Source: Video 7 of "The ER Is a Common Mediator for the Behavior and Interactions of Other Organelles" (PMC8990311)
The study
The authors use Arabidopsis lines with fluorescent proteins targeted to plastids, mitochondria, peroxisomes and the endoplasmic reticulum (ER), and film intact seedlings by confocal microscopy to see how these organelles are placed and move relative to each other.

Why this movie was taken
It follows tubular mitochondria together with the ER and chloroplasts in a hypocotyl cell of the elm1 mutant, which is impaired in mitochondrial fission and so has greatly elongated mitochondria. Green is GFP in mitochondria, red is RFP in the ER lumen, and blue is false-colored chlorophyll autofluorescence marking chloroplasts. No stress treatment is mentioned for this movie. Single merged panel, 128 frames; the caption gives about 387 s in total, or about 3 s per frame, although the general methods give 1.935 s per frame, so the interval is unsure. No clock is printed. Scale bar 10 µm.

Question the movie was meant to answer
How are elongated mitochondria, chloroplasts and the ER positioned relative to one another, and how does this change as they move?

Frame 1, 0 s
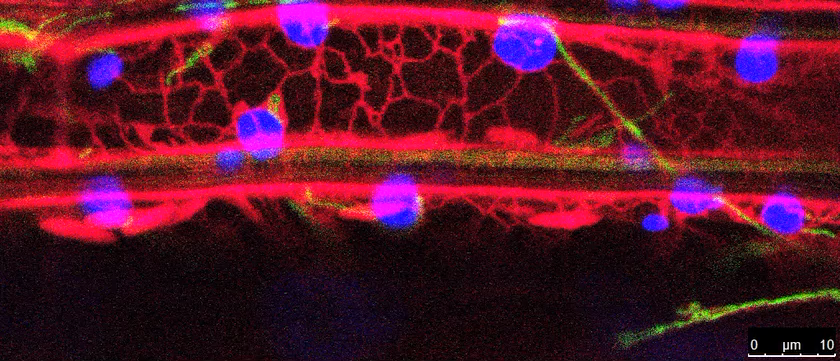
These hypocotyl cells hold most of their cytoplasm as a thin layer around a large central vacuole, so ER, chloroplasts and mitochondria share a narrow space. In plants, actin and myosin drive most organelle movement and ER remodelling. Mitochondria normally stay short because fission balances fusion. ELM1 helps recruit the dynamin-related fission machinery to them, so its loss leaves long tubules whose course can be followed past several neighbours at once. The movie asks whether those tubules, the ER and chloroplasts keep their relative positions as they move.

At the start, the upper cell's cortical ER forms an open polygonal network of tubules with small sheet-like patches, joining denser ER along the side walls. The spindle-shaped, lumen-rich swellings in the lower cell are probably ER bodies. ER borders the chloroplasts, and in the close-up a strand crosses one chloroplast's face while a short mitochondrial segment, perhaps part of a longer tubule, lies in a pocket between chloroplast and ER. Elsewhere a mitochondrion extends roughly 20 µm from a chloroplast at the upper cell's edge toward others near the shared wall; apparent continuity past that wall may be overlap in projection. Such closeness suggests association, but one frame cannot show tethering.

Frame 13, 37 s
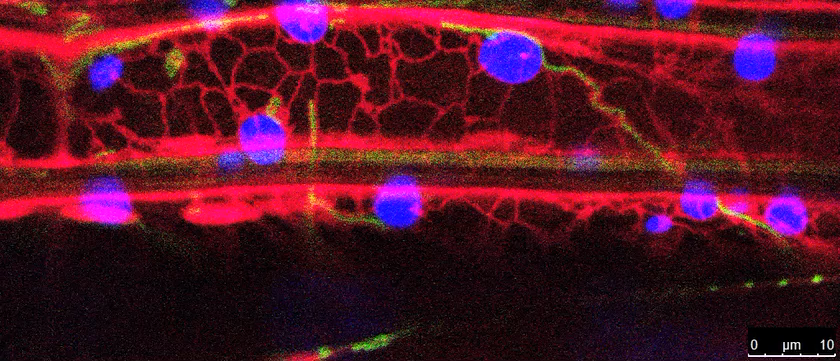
The long mitochondrion goes slack but keeps its contacts. It stays straight until about 12 s, then buckles within one frame interval by 15 s and develops kinks between the same two chloroplasts, suggesting a fall in pulling force along it. The mitochondrial segment beyond the shared wall kinks at the same moment, so the two segments are probably one tubule running beneath that wall-like band, or at least share one pull. Its upper part hugs the chloroplast and by 37 s reaches past it along the cell edge, so the tubule probably slides around the plastid, which itself shifts only about 2 µm.

Nearby, another mitochondrion extends from the shared wall into the upper cell from about 24 s, lying along an ER strand that was already there; a shared actin track could explain this without direct tethering. A third contracts from a tubule to a compact body within an ER mesh, by folding or by tilting out of focus.

In the lower cell, a mitochondrion streams at roughly 1 µm/s (at 3 s per frame), and an ER body catches it up. The thin beaded thread behind is either stretched tubule or separate mitochondria. Most chloroplasts barely move while ER polygons remodel around them.

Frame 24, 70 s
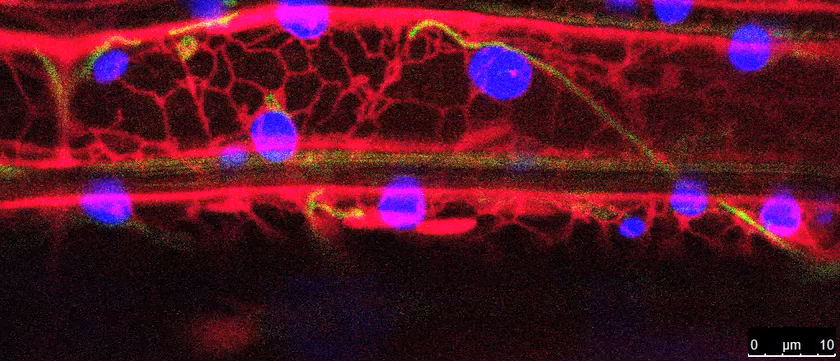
The long mitochondrion comes back under tension: its kinks are gone by about 43-49 s, while it still spans the same two chloroplasts. Its leading end advances roughly 4 µm past the upper chloroplast, then from 58 s hooks off the cell edge into the cortical ER, where strands are bunching into a diagonal bundle. It is probably being pulled, with tip and ER perhaps sharing an actin track.

Other contacts prove reversible. The mitochondrion that had extended from the shared wall curls at 49-55 s and withdraws. In the lower cell, a mitochondrion that reached a chloroplast shortens, leaving a small gap by 58-70 s, while ER bodies slide past the nearly stationary plastid.

Farther into the lower cell, evenly spaced mitochondrial beads joined by faint signal favour one stretched, beaded tubule over separate mitochondria. Two ER bodies race along it at about 3 µm/s (at 3 s per frame), then slow as they leave focus.

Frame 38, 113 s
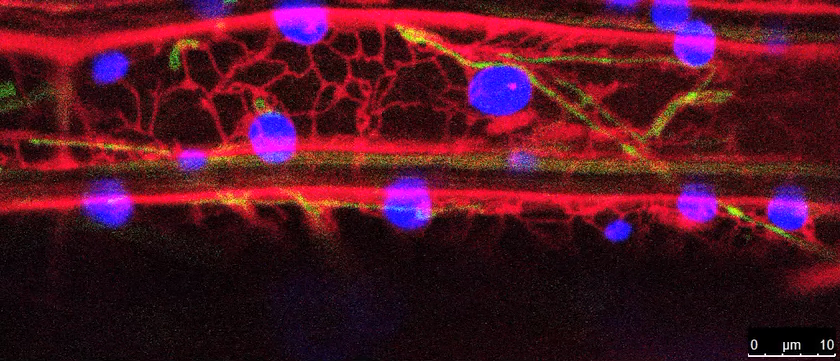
The long mitochondrion keeps hold of the same chloroplast while its shape changes. Its hooked end swings back to a straight line by 76 s, so the excursion into the cortical ER was brief. The stretch beyond the plastid thins by 85 s and breaks up into beads by 88 s, within a single frame interval; it looks more even again by 113 s. The segment beyond the shared wall beads at 82-88 s too, again favouring one tubule under one tension. Faint signal between beads suggests redistributed matrix, not completed fission; elm1 tubules elsewhere bead as they thread through the ER mesh (PMC4585081), though light stress can also bead mitochondria in other cells (PMC11853634).

More mitochondria appear on the far side of that chloroplast from 82-91 s. By 98 s, one runs along the ER-rich edge toward a second chloroplast, which has been creeping nearer since about 76 s and covers roughly 6 µm by 113 s. The plastid may be towed, or both may follow shared actin. A new ER strand appears beside the long mitochondrion by 107 s, and mitochondrial signal along it is clear at 113 s, again favouring a common route.

The earlier compact mitochondrion re-extends as a hook, so its contraction was folding or tilting, not division.

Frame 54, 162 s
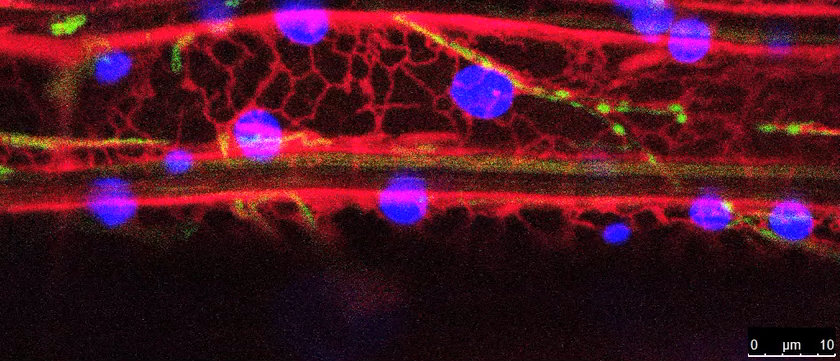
The mitochondrion running along the cell edge lets go of its chloroplast. It still reaches the second plastid at 137 s, but its free end then retreats at roughly 1-2 µm/s (at 3 s per frame), and by 162 s it can no longer be told apart from the strand beside the first plastid. The second chloroplast stays put, which weakens the towing idea raised earlier and argues against a firm tether.

The long mitochondrion holds on to the first plastid, and mitochondria and ER straighten together there. From about 137 s that plastid drifts roughly 2 µm with them, suggesting a shared pull. An ER-lumen spot keeps its place on the plastid's face, a more stable contact. Beneath it, ER patches give way to open polygons.

Beyond the plastid, the V-shaped mitochondrion leaves the shared wall by 128 s and lines up with a second strand, producing a fork. Matrix-rich beads joined by faint signal persist through 162 s, so division remains unproven; the fork could be branching or two tubules running together.

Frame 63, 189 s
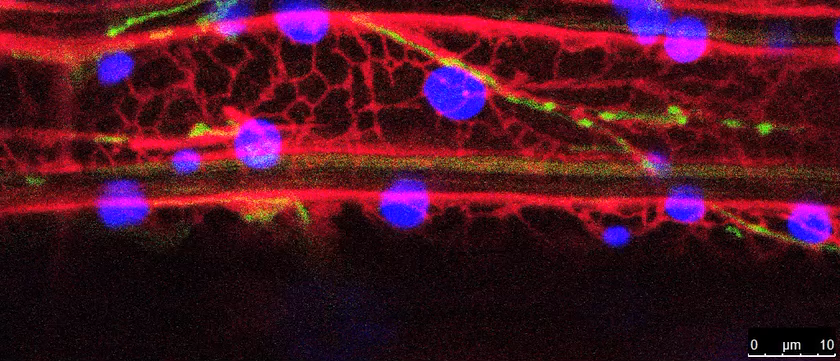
The long mitochondrion, its ER strand and the first plastid now shift together, strengthening the case for a shared pull. The plastid is carried about 3 µm toward the upper edge, mostly at 165-177 s, then nearly stops while the mitochondrial tip advances another 2-3 µm. The tubule can therefore slide along the plastid, so any tether is loose. The ER-lumen spot keeps its place on the plastid's face throughout, as expected if that ER is attached.

At the fork, the side arm's far end stays put while the main strand is drawn away, and a gap opens between them by 189 s. Two adjoining tubules now seem likelier than a branch, though a faint bridge or a late fission is possible. Meanwhile another beaded tubule streams toward the side arm's far end, narrowing the space between them from about 9 to 4 µm and letting its own thin tail follow into view.

Elsewhere, a mitochondrion lying across another chloroplast bunches at its margin by 177 s and sits about 3 µm away by 189 s. In the neighbouring cell above, a compact mitochondrion unfurls into a tubule toward a chloroplast, its tip moving at about 0.6 µm/s (at 3 s per frame), probably along actin.

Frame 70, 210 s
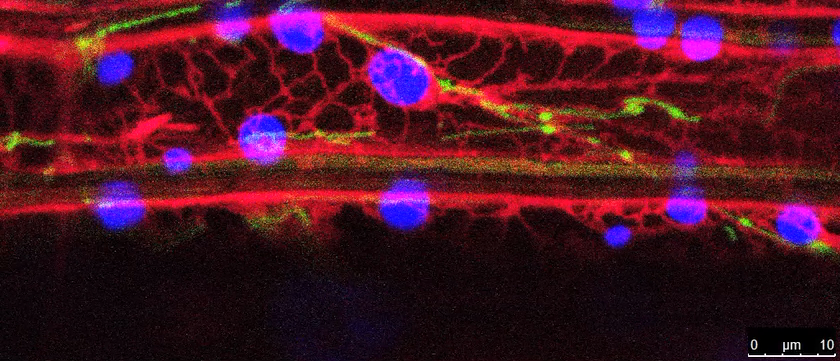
The first plastid moves off again, travelling about 6-7 µm toward the upper cell edge along the strand of mitochondrion and ER, fastest between about 195 and 204 s, then nearly stopping. ER gathers against its trailing side and a mesh develops over its face, obscuring the earlier lumen spot. This fits ER attached to and dragged by the plastid, with actin-myosin probably supplying the force.

The incoming tubule meets the side arm end to end at about 195 s, and by 210 s the two stretch and bend as one. Fusion would explain this, and loss of ELM1 does not remove fusion, but close contact would look the same. The joined arm also follows the plastid, closing the gap at the fork; a shared pull or a thin link could explain this, so separate tubules there are less certain than I suggested. The main strand's rear bead parts from a plastid near the shared wall as the two move in opposite directions.

Another chloroplast swaps partners while staying put: its neighbouring mitochondrion and ER bodies move away, and a different mitochondrion arrives at roughly 3 µm/s (at 3 s per frame), stretching across its face by 210 s. Behind it, a thin thread passes close to the fork's bead. In the lower cell, a mitochondrion streams past a plastid without displacing it, so proximity alone does not tether.

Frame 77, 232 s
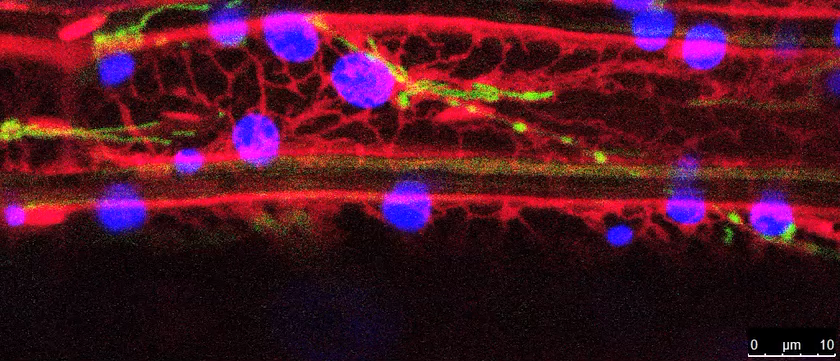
The first plastid travels about 4 µm farther, now more along the cell than up the strand. ER stays gathered at its trailing margin, with tubules fanning out, as expected if attached ER is dragged. The mitochondrion-ER strand, straight until about 219 s, bends beside the plastid by 229-232 s, with mitochondrial signal bunched there and a new short prong. Probably several pulls now compete.

The joined side arm moves as one body: its free end, which was the newcomer's rear, is drawn roughly 17 µm toward the plastid, doubling up on the way, and a matrix-rich bead slides the same way at about 0.6 µm/s (at 3 s per frame). This strengthens the case for fusion or firm attachment between those two. The beaded thread shifts only about 3 µm, so arm and thread again look like two tubules sliding past each other rather than a branch.

The mitochondrion crossing the second chloroplast passes on at about 2 µm/s, barely moving it. The thread behind has a free rear end by 216 s and follows the same route, probably shared actin.

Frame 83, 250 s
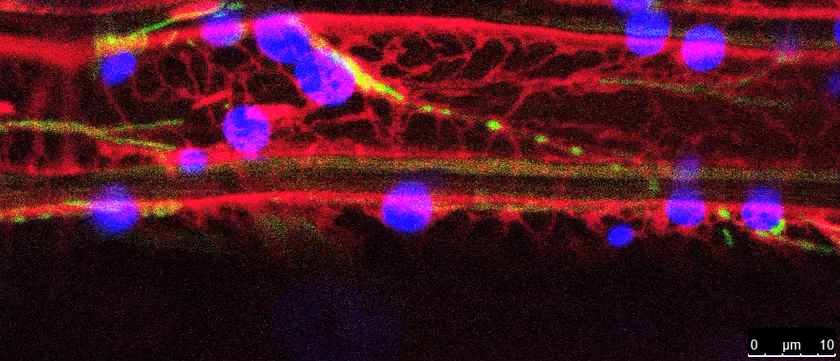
The first plastid comes up against a chloroplast at the upper cell edge, and the mitochondrion-ER strand pulls straight along its flank. The plastid covers about 4 µm, slowing after 247 s as the two outlines meet, so the neighbour may be blocking it. The strand's kink straightens by 247-250 s and its short prong is gone by 238 s, so one direction of pull now seems to dominate.

The side arm's free end draws in another 17 µm or so, at about 1-2 µm/s up to 238 s, then more slowly and in steps, until it merges with the thickened strand. The beaded thread creeps only about 3 µm with its bead spacing kept, again favouring two tubules sliding past each other; merged signal does not prove fusion.

An ER body passes beneath the plastid the same way at about 1-2 µm/s, slowing as it overlaps another chloroplast. In the lower cell, a small chlorophyll-bearing body streams toward a nearly stationary chloroplast at about 3.5 µm/s and is lost within its outline by 250 s. Both probably ride actin-myosin streaming without firm attachment to their neighbours.

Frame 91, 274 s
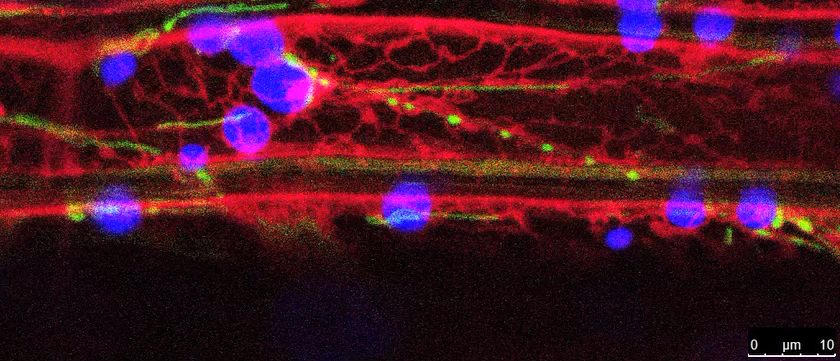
The plastids at the upper cell edge now move as a group, so the neighbour isn't the fixed obstacle I suggested. The first plastid covers about 5 µm, its neighbour 3-4 µm and the next one 1-2 µm, as expected if the first pushes the others or all share a graded pull. ER strands converge to a point at the first plastid's trailing margin, again suggesting attached ER under tension.

The thick mitochondrial part draws in along the plastid by 259 s, while the beaded thread follows by 4-5 µm. A thin but unbroken line of matrix signal still joins the front bead to the mass on the plastid at 274 s, so the thread probably remains one stretched tubule, anchored at the plastid and pulled fine in between.

Other mitochondria stream independently. A roughly 20 µm tubule follows an ER strand toward the same plastid, speeding from about 0.8 to 1.7 µm/s (at 3 s per frame) as its hooked front straightens. Another emerges ahead of that tubule at 265-268 s and races on in the same direction, crossing the beaded thread and then a chloroplast at over 3 µm/s without displacing either, arguing against firm tethering. Both probably ride actin-myosin.

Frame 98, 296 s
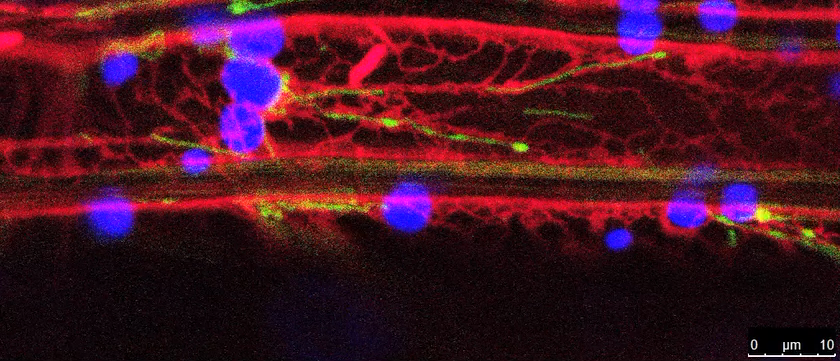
The beaded thread now behaves like a single mitochondrion under tension that loses its rear anchor. Its rear bead creeps only about 2 µm up to 289 s, then recoils roughly 7 µm and another 4 µm in the next two frames. The thread shortens by about a quarter as most beads blend into an even tubule, strong evidence that they shared one matrix. Beading was thus probably reversible pearling, not division.

The roughly 20 µm tubule reaches the first plastid's trailing margin by about 280 s, then slows and bunches there while the plastid travels 3-4 µm farther. A second long tubule comes off the cell edge onto the same ER strand, again suggesting shared actin.

An ER body emerges beside that plastid from 277 s and swings onto an ER strand as the lumen-rich patch over the plastid fades. That patch was probably the body passing, not attached ER.

In the lower cell, a mitochondrion crosses two chloroplasts at about 2-3 µm/s (at 3 s per frame) without carrying either along, so contact doesn't require tethering.

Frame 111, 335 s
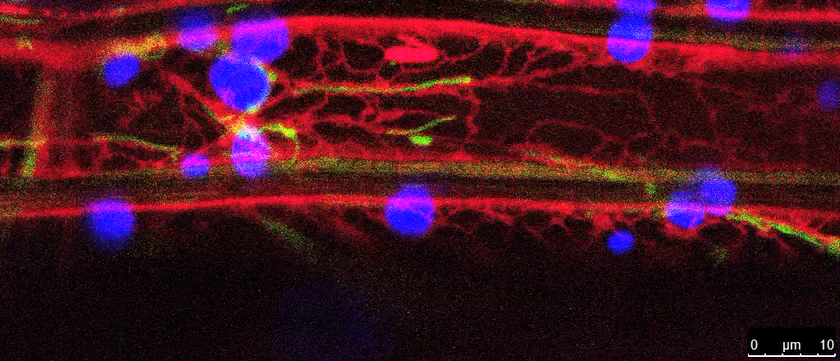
The gap between two stacked plastids is now where mitochondria and ER gather. The formerly beaded tubule slides in mostly intact: its rear end travels about 27 µm, first at 0.6-0.9 µm/s (at 3 s per frame), then slows and hooks after 323 s, crumpling to a short clump. Mitochondrial signal outlines the upper plastid and crosses the lower one, so some tubule probably wraps around or over them. The lower plastid shifts about 3 µm toward the shared wall, opening the gap, and ER strands converge there, as expected of a shared anchoring or pulling point; the cause is unproven.

Three more mitochondria approach stop-and-go. The second long tubule nearly pauses at 308-323 s, a short one stalls and buckles until 329 s, then both advance at about 1 µm/s and straighten, suggesting intermittent actin-myosin pull. Meanwhile, an ER body drifts 5 µm the opposite way, and in the lower cell a mitochondrion crosses a stationary chloroplast without carrying it, so proximity still permits independent movement.

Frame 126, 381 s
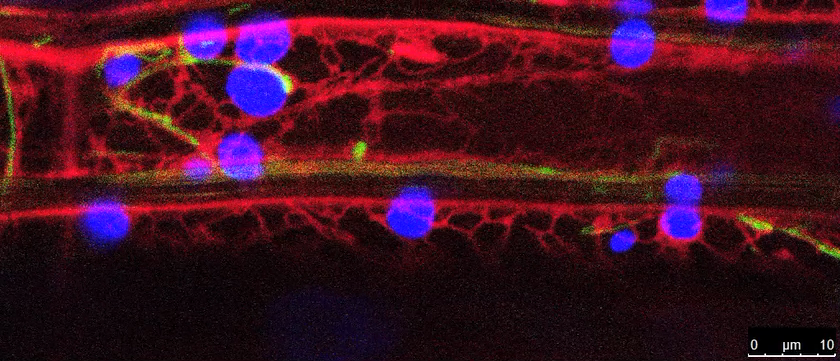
The gap between the stacked plastids turns out to be a temporary crossing point rather than the fixed anchor I proposed. The second long tubule enters it from one side at about 1 µm/s (at 3 s per frame), while mitochondrial signal lengthens along an ER strand on the other, reaching toward a small plastid by 350-360 s. The crumpled clump also unwinds, and a short tubule leaves the gap at about 1.5 µm/s; crowding hides which is which. Shared actin-myosin tracks probably meet here.

One tubule traces the upper plastid's margin from gap to top by 372 s. By 381 s its rear end has left the gap and bunched on the flank, while the rest extends past the neighbouring plastids, so it slides around the plastid without losing contact. The plastid simultaneously shifts about 2 µm and rounds up from a pointed shape, suggesting released tension, though tilting could contribute. Between the separated plastids, converging ER strands give way to open mesh, again favouring reversible, sliding associations.

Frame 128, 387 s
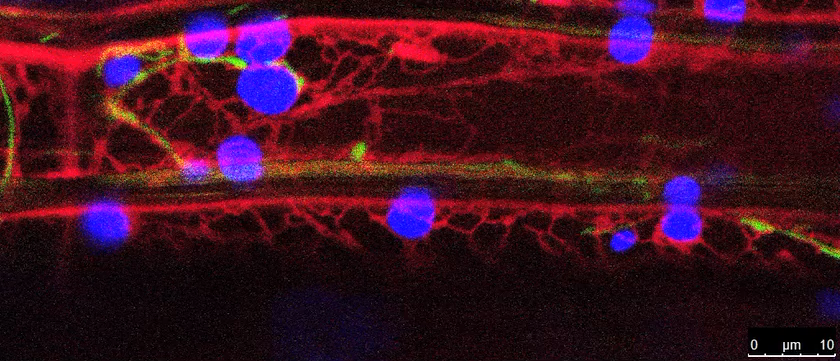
The tubule around the upper plastid shifts along it and may break in the last frame. Its matrix-rich bunch on the plastid's flank dwindles by 384 s while signal brightens along the stretch toward the neighbouring plastids, so matrix or the whole tubule slides that way along an unbroken path. At 387 s a gap of about 2 µm separates a thick, blunt end from the remnant still on the flank. That is what a late division or a snapped thin neck would look like, and fission is not wholly blocked in elm1 (PMC5666842); but one frame cannot exclude the middle stretch slipping out of focus beneath the touching plastids. The plastid meanwhile moves about 1 µm the opposite way, carrying the remnant, which could stretch the tubule.

On the ER strand facing the lower plastids, a matrix bead moves about 4 µm away from them, while the mitochondrial signal behind it thins and its other end reaches the small plastid beside the shared wall by 387 s. Stretching of one tubule would explain both; a second mitochondrion following behind is possible. The strand bows as it moves, so ER and mitochondrion still share a course.

The lower plastid hardly moves. The movie thus ends favouring close but sliding, reversible associations, probably shaped by shared actin-myosin tracks; proximity alone does not establish tethering.

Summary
These cells keep organelles in thin cytoplasm around a vacuole. Actin-myosin, not labelled here, probably supplies most of the movement, and loss of ELM1 leaves mitochondria as long tubules. At 0 s one tubule spans about 20 µm between chloroplasts across an open cortical ER network. It buckles at 15 s, retightens by 43-49 s and slides past the upper chloroplast, then beads abruptly at 85-88 s. By 113 s mitochondria share new ER strands, and one reaches a second chloroplast but withdraws by 162 s.

From about 165 s the first chloroplast travels stepwise with the mitochondrion-ER strand, meeting neighbours at 250 s and moving with them by 274 s. It covers about 26 µm by 296 s, while several other chloroplasts barely shift. Two tubules meet end to end at 195 s and then move as one. A beaded tubule recoils and smooths at 289-296 s. Mitochondria then gather between stacked chloroplasts by 335 s. By 387 s the lower two have separated, and the tubule bordering the upper one shows a gap that may be a break.

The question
The movie answers partly. Elongated mitochondria often lie along ER strands and chloroplast margins, sometimes bordering several chloroplasts (0, 113, 232, 381 s). These positions change mainly by sliding: tubules extend, fold, straighten and leave while ER polygons remodel around them. One chloroplast moves together with ER and mitochondria (165-296 s), suggesting mechanical coupling or a shared track. Yet other mitochondria cross chloroplasts without carrying them (210, 271-274, 296 s), so closeness alone is not tethering. Proximity and co-movement are clear, but membrane contacts, tethers and motors are not shown. Overlap in depth and the uncertain frame interval limit contact and speed estimates.

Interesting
First, a long mitochondrion beads within one or two frames (85-88 s) along its visible length; beads persist through much of the next three minutes, then largely smooth when a rear end recoils at 289-296 s. Beading may be reversible pearling under tension, or stretching through the ER mesh, as proposed for elm1 mitochondria (PMC4585081); light stress from imaging can also bead mitochondria (PMC11853634). I am fairly confident in the shape change, less so in the cause. Laser-cutting one end, with matrix photoactivation to test continuity and a lower laser dose as control, would check this.

Second, one chloroplast travels about 26 µm in just over two minutes while others stay nearly still, then joins a cluster that partly separates by 387 s. Local actin tracks or loss of anchorage could explain this. The travel is certain, the cause speculative. Actin imaging with latrunculin treatment or myosin mutants would test it.

Third, ER gathers behind that moving chloroplast (210-274 s), and an open mesh returns between the chloroplasts once they separate (381 s). The chloroplast may drag attached ER, but a passing ER body mimicked attachment. I am moderately sure of the association. Optical trapping of the chloroplast with fast volumetric imaging would test it.

